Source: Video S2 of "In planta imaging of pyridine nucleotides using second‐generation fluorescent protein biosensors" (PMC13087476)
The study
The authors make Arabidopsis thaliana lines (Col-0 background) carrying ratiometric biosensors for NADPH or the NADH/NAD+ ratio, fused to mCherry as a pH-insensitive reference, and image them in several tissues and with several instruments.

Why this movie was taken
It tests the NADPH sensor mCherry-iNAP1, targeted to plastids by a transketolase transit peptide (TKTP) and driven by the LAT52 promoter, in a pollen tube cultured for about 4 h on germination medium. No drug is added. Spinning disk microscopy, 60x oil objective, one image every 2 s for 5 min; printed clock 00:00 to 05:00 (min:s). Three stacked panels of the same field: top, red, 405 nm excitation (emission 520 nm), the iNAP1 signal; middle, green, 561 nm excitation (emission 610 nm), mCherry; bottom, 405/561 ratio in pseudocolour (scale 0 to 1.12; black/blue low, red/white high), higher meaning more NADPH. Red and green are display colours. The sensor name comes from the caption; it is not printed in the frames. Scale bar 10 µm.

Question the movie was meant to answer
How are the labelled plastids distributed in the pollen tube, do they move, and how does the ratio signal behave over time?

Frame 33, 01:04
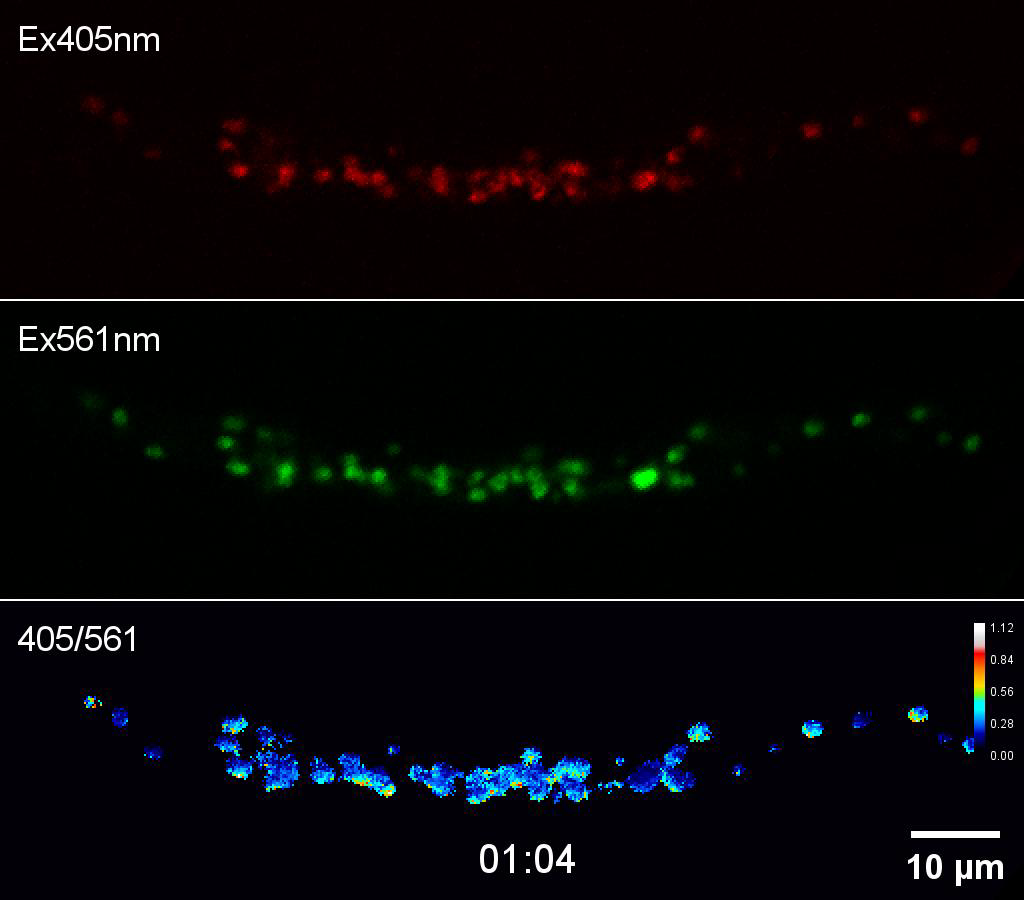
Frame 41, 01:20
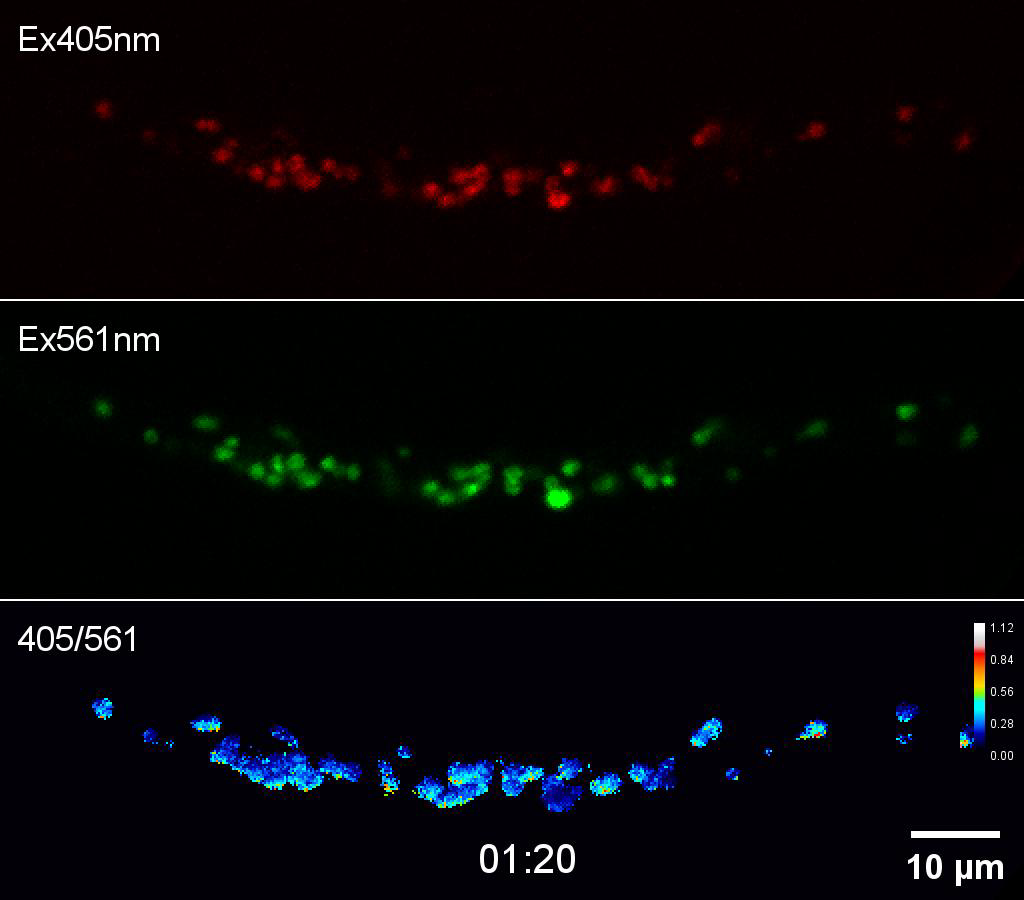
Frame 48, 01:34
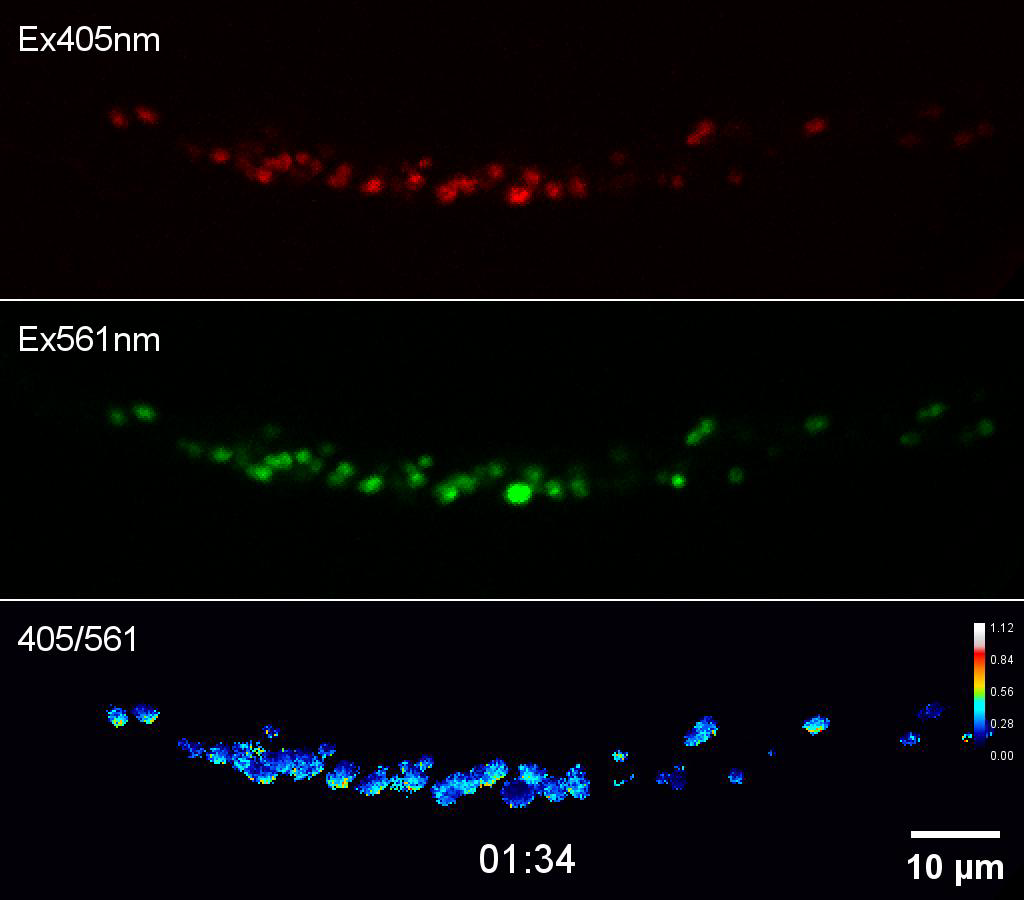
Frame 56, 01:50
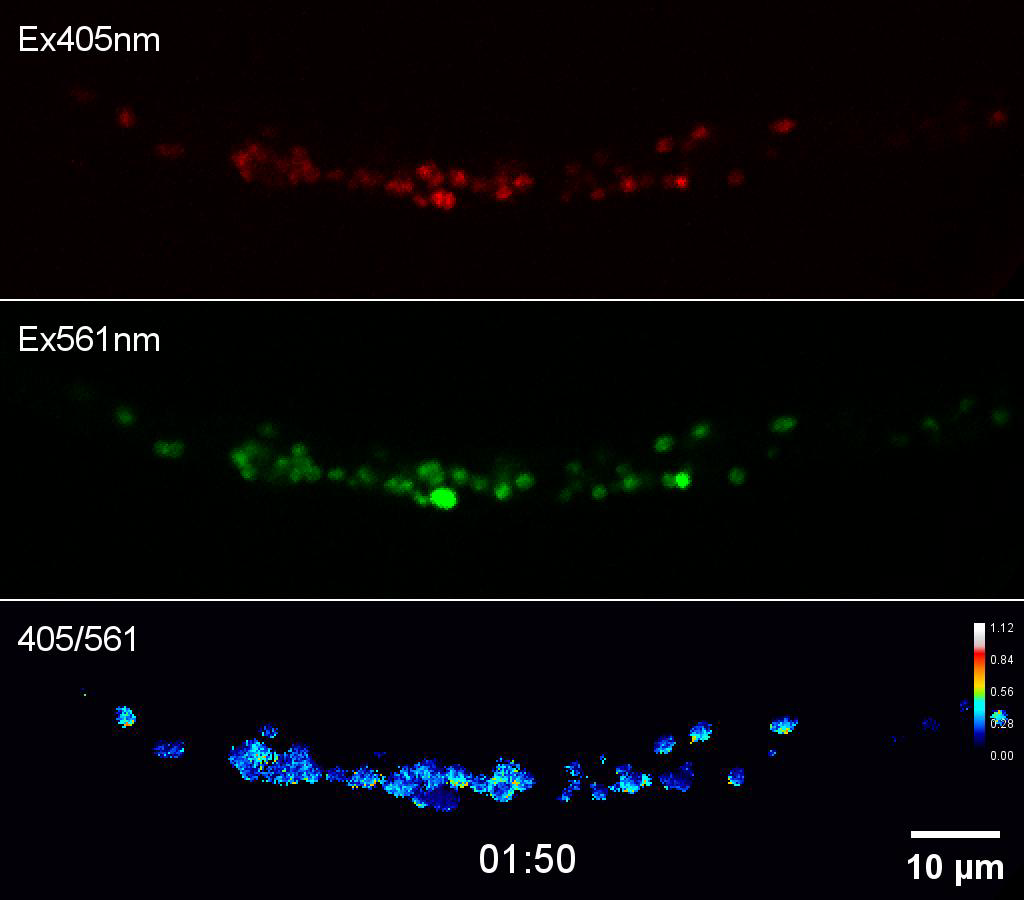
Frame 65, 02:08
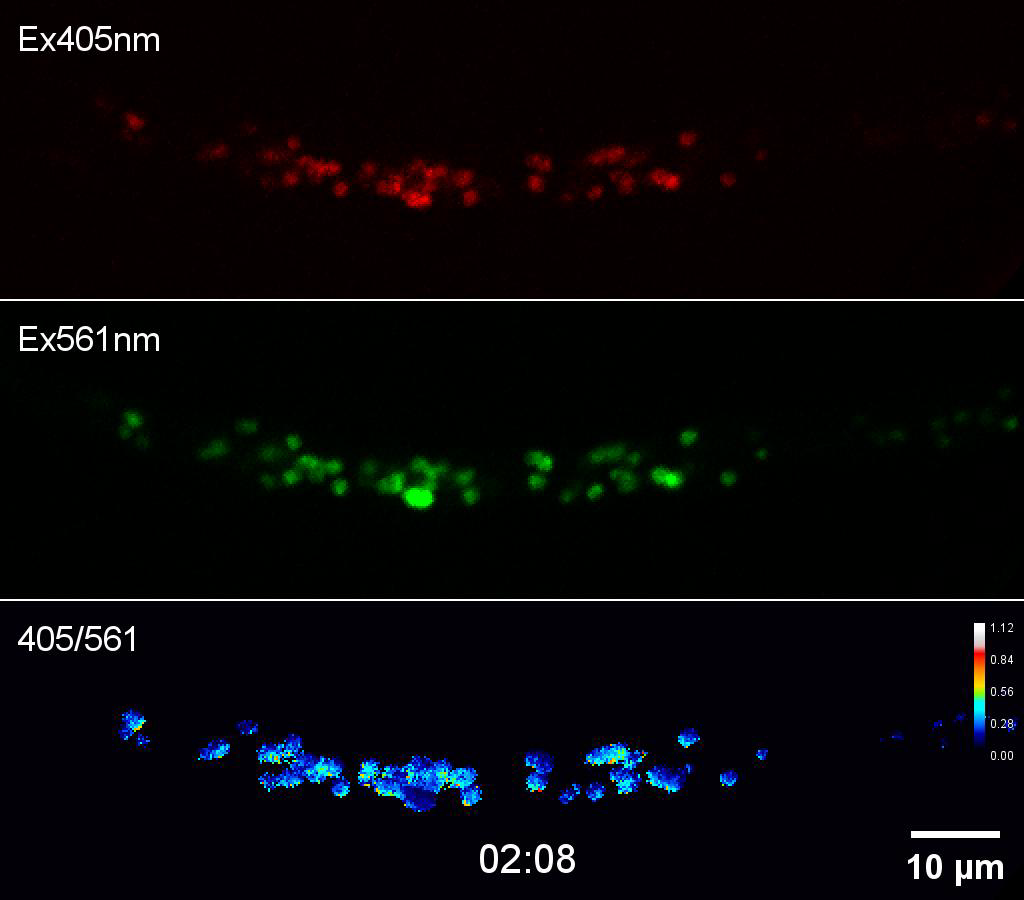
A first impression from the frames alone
One oversized, sensor-rich body keeps a much lower 405/561 ratio than the other plastids for minutes. Seen: a single body, clearly larger and brighter than its neighbours, reads about 0.15 against about 0.26 in the population whenever it is sharp (01:20, 02:50, 05:00). It keeps this value while isolated, crowded, moving or parked. Its iNAP1 signal is also the strongest in the tube, so the low ratio reflects disproportionate mCherry, not missing sensor. Established: mCherry resists acid and proteolysis better than YFP-type sensors, so degrading compartments can accumulate it. Inference: it could be an unusually large or NADPH-poor plastid, a tight plastid aggregate, a plastid being degraded, or one holding clumped sensor. The background mentions no such plastid class.

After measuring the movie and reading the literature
One bright plastid reads half the normal ratio
In the one pollen tube filmed with this NADPH sensor, one bright plastid-like body showed less than half the usual sensor ratio in the 100 frames where it was tracked, apparently because its red reference signal is unusually strong; whether it really holds less NADPH is untested.

Why this body reads low is untested: no ligand-insensitive control, acid or autophagy marker, raw stack or second iNAP1 tube is available. What is seen is one body in one tube.

Most plastids here report a similar 405/561 ratio. This body, in the 100 of 151 frames where it could be measured, reads a median of 0.105 against 0.236 for the others; its core reads 0.096 against 0.232. The value shows no trend over minutes, while the body moves, parks and sits among other plastids. It leaves focus between frames 109 and 122, so identity across that gap is inferred. It is among the three lowest objects in every measured frame but never the very lowest, and the distributions overlap.

The obvious artefact is saturation, since the green display clips inside the body. In unclipped pixels the printed ratio follows displayed 405 over 561 linearly, so the ratio was not made from the clipped display. Back-calculation gives about three times the mCherry of a bright normal plastid, with 405 only about 1.5 times higher. Objects with equally strong 405 read 0.24. Two cautions remain: 405 also approaches its display ceiling in the body, and its ratio rises with its own 405 signal.

'Oversized' is only partly right. The body is wider than isolated plastids (about 2.0 against 1.5 µm), but barely wider than crowded bright ones in the mCherry channel. Two normal-sized bodies also read about 0.10 and 0.11-0.13 for part of the movie, so size is not required. Neither of the two other pollen-tube movies has such an mCherry outlier, yet low-ratio detections are similarly frequent in one and somewhat rarer in the other. Root-hair evidence is contradictory.

The nominal reading is less NADPH. But iNAP1 binds NADPH near 1 µM; if the stroma holds far more, only severe depletion would halve the ratio, and depletion would not raise mCherry. I favour, at about even odds, excess red fluorophore per working sensor, from old, cleaved or clumped protein or a plastid entering turnover. Such effects are known elsewhere (abstracts).

The source paper already plots lasting ratio differences between plastids in Figure 5 and remarks on varied size and intensity. What is left is modest: in this tube, one body's low ratio goes with an excess of the reference colour, so its absolute ratio should not be read as NADPH without that check.

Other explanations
1) Truly NADPH-poor plastid with high expression, about 22%. For: nominal reading of the sensor; low ratio also in less bright bodies; plotted plastid ratios vary several-fold (Fig 5C). Against: needs NADPH near the low-micromolar range for minutes (inference), and does not explain the mCherry excess.
2) Non-plastid or autofluorescent body, about 13%. For: rare brightness outlier, no unlabelled control. Against: bright in both channels, moves with the plastid file; these sensor lines were reported to co-localise exclusively with FtsZ1.
3) Raw 405 saturation or processing, about 10%. For: 405 display reaches its ceiling in the body. Against: the left body reads low at ordinary 405 values (60-105), and equally 405-bright objects read 0.24. Raw data unavailable.
4) Cluster, under 5%. Averaging ordinary plastids keeps the ordinary ratio (inference); a cluster of abnormal ones is not excluded.
5) Clipping of the 561 display, channel offset or background, about 1%. The ratio does not follow the clipped display; offset is 1 px and affects rims, not the core.

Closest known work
Nearest opened: PMC13087476 (source): plots lasting plastid-to-plastid ratio differences and notes diverse sensor intensity. Left as new: only that one body combines high mCherry with a stable low ratio in this tube.
PMC9763403 (opened in part): same sensors in pollen plastids, Kd, range, FtsZ1 co-localisation; the parts read do not describe a low-ratio outlier.
Not opened, abstracts only: PMC3931630 and PMC10085801 (red protein cleaved from fusions and accumulating in lysosomes, animal cells); PMC6548237 (tandem timers in plants, fluorophore ratio reports protein age); PMC3526119 (heterogeneous plastids within a cell).

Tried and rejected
561 display clipping as cause: rejected. Channel shift: 1 px. General dependence on 405 brightness: rejected; the ratio does fall with mCherry brightness pixel by pixel, from 0.219 to 0.153, partly because selecting bright mCherry selects such bodies. 'Lowest in every frame': failed, 0 of 100. Gaussian size fits: 2 of 102 passed. 'Low-ratio objects occur only in this movie': failed. Root-hair comparison: contradictory. Apparent rise of the x~340 body to 0.20 after frame 59: not claimed, neighbours overlap.

